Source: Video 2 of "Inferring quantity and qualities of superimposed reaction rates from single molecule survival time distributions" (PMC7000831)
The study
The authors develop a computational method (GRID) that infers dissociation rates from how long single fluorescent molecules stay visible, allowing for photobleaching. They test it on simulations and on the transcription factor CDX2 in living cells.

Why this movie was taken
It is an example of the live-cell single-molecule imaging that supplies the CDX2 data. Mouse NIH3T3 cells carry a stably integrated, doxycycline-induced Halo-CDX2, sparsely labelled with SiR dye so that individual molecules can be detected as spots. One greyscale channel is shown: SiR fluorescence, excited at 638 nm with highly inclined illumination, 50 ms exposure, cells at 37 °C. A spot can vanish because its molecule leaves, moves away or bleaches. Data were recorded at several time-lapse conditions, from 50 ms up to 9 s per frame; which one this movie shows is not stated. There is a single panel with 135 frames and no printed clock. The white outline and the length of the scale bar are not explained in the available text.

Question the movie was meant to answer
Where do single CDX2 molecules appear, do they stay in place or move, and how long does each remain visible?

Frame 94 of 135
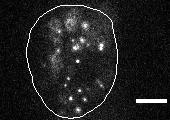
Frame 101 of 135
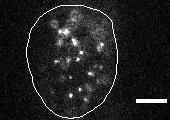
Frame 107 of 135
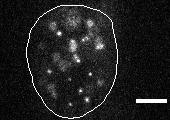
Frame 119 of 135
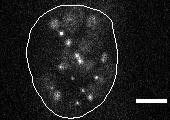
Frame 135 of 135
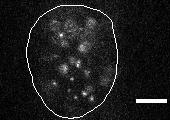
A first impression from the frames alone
Three defocused CDX2 patches hold their places longer than most in-focus spots. Three diffuse patches (upper left, top centre, upper right) recur at nearly fixed, separated positions in most sampled frames from 104 to 135; the notes describe only two. An earlier ring-like patch near the top similarly recurs from about 54 to 81. Freely mobile molecules would not redraw the same patches, so these are probably CDX2 molecules or small groups held above or below focus. A compact-spot detector would miss these long stays, or count only the moments when one sharpens.

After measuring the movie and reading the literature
Blurred long-lived spots are probably out-of-focus molecules
In one nucleus, four fuzzy patches of light near the top stayed at nearly the same place for 34 to 57 frames, and at least two of them look like stationary labelled CDX2 molecules lying out of focus, with no sign that they bind for longer than the longer-lived sharp spots.

What could not be tested comes first. There is no depth measurement, no dye-free movie, no unclipped brightness and no stated frame interval, so depth, single-molecule identity and binding to chromatin remain inferences. The claim that the patches outlast most sharp spots is not established.

The patches themselves are real in this one nucleus. Four of four sites (three late, one earlier) are dark and then lit repeatedly at one place for 34-57 frames, so they are not a fixed background. Two of four, the upper-right patch and the earlier ring, have clean centres steady to about 1 px. The upper-left patch is confused by a sharp neighbour, and the top-centre patch is more than one source with passing blurs.

Stationary molecules out of focus are the best explanation. The earlier patch shows a bright centre with a surrounding ring, as an out-of-focus point source does. The upper-right patch starts compact and spreads, its half-light radius going from 2.2 to 3.3 px. Detections near this pole are wide, with 16-32% sharp, against 68-78% at y 70-90, so this part of the nucleus probably lies away from the focal plane.

Several results count against a stronger reading. Only one of four patches passes the ring test, and 4.3% of random site-windows reach a contrast above 10. Only one of four, the upper-right, goes dark and returns at its old level (frames 130-131), which hints at one blinking molecule but could be two in succession; the other three show no gap. Its light is roughly constant in an aperture but rises in a Gaussian fit. Three sharp sources did not broaden while it did, so its spread was not a shift of the whole focal plane; local axial motion or a replacement molecule is needed.

On lifetimes, the patches outlast the typical detection because most sharp detections last one frame. But sharp spots also reach 57-135 frames, and at frame 115 the share lasting 34 frames or more runs from 12% to about 40% depending on the linking rule. The three late patches are cut off by the end of the movie.

Supplementary Video 1 has one mildly broadened persistent source and no resolved ring.

The paper's CDX2 figures show no such patches, and the passages read describe 2D Gaussian tracking without discussing defocus. Limited depth of field is well known: the nearest study opened measured 750 nm and discarded wide spots. What remains is an ordinary optical limit illustrated by four patches in one cell; any effect on the published rates is untested.

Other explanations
1. Fixed background or autofluorescence, about 0.03: 4 of 4 sites are dark before onset; Supplementary Fig. 4 shows no nuclear signal without Halo fusion.
2. Freely diffusing molecules repeatedly crossing, about 0.05 for UR and ring, about 0.2 for part of TC: steady centres argue against it; shuffled frames give chance tracks of 16-34 frames, so tracking alone is weak evidence, and transient blurs cross the TC area at 84-100.
3. Clusters or several molecules per patch, about 0.25 overall: UR's gap argues against it, but UL, TC and ring have no gap, and total light (ring about 5000) exceeds that of typical sharp spots (1300-2100; mildly defocused 3080), which clipping may explain.
4. Confined motion inside a small domain, about 0.07: explains a smooth disc, as in 3 of 4, but not the ring's central peak.
5. UR is two successive molecules (before and after spreading, or before and after the gap), about 0.3.
6. Label in a cytoplasmic structure above or below the nucleus, about 0.1: Supplementary Fig. 4 shows such signal only outside the outline; one 2D movie cannot exclude it.
7. Whole-field focus drift as the cause of UR's spread: tested and disfavoured, since 0 of 3 followed sharp sources broadened.

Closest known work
Nearest: PMC4640500 (opened, passages): glucocorticoid receptor single molecules in the nucleus; measures depth of field (750 nm) and width growth with defocus and discards wide spots. Same limit; it corrects mobile fractions rather than following defocused stationary molecules. What is left as new is only an example: four such patches followed in one CDX2 movie.
PMC5809147 Spot-On (opened, passages): defocalisation bias for mobile molecules; immobile ones are said generally to stay in focus until bleached. UR (1 molecule or site) may be an exception.
PMC10643137 (opened, one passage): 3D double-helix tracking recovers axial position, the proper remedy.
PMC5482060 (opened, passages): acquisition sampling bias in residence times; no defocus passage returned.
PMC7041438, PMC9588069 (search openings only): defocused axial localisation; multifocus and HILO tracking of transcription factors.

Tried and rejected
- Fixed background: rejected by dark baselines in 4 of 4.
- Broad-scale tracking against shuffled frames: chance runs of 16-34 frames, too weak alone.
- Run map: 13-24% of positions have equally long runs, so length alone is not distinctive.
- Disc and Gaussian fits for UL unreliable (sharp neighbour).
- Permissive follower probably inflated by hopping between neighbours; strict linker added.
- Ring test: positive in 1 of 4; 4.3% of random windows also exceed 10.
- Whole-field focus drift for UR: 0 of 3 sharp sources broadened.
- Blink test: gap in 1 of 4.
- Movie 1 run maps contaminated by the outline; replaced by median profiles.
- Frame interval not established, so no lifetimes in seconds. A search for axial drift and residence time returned nothing relevant.

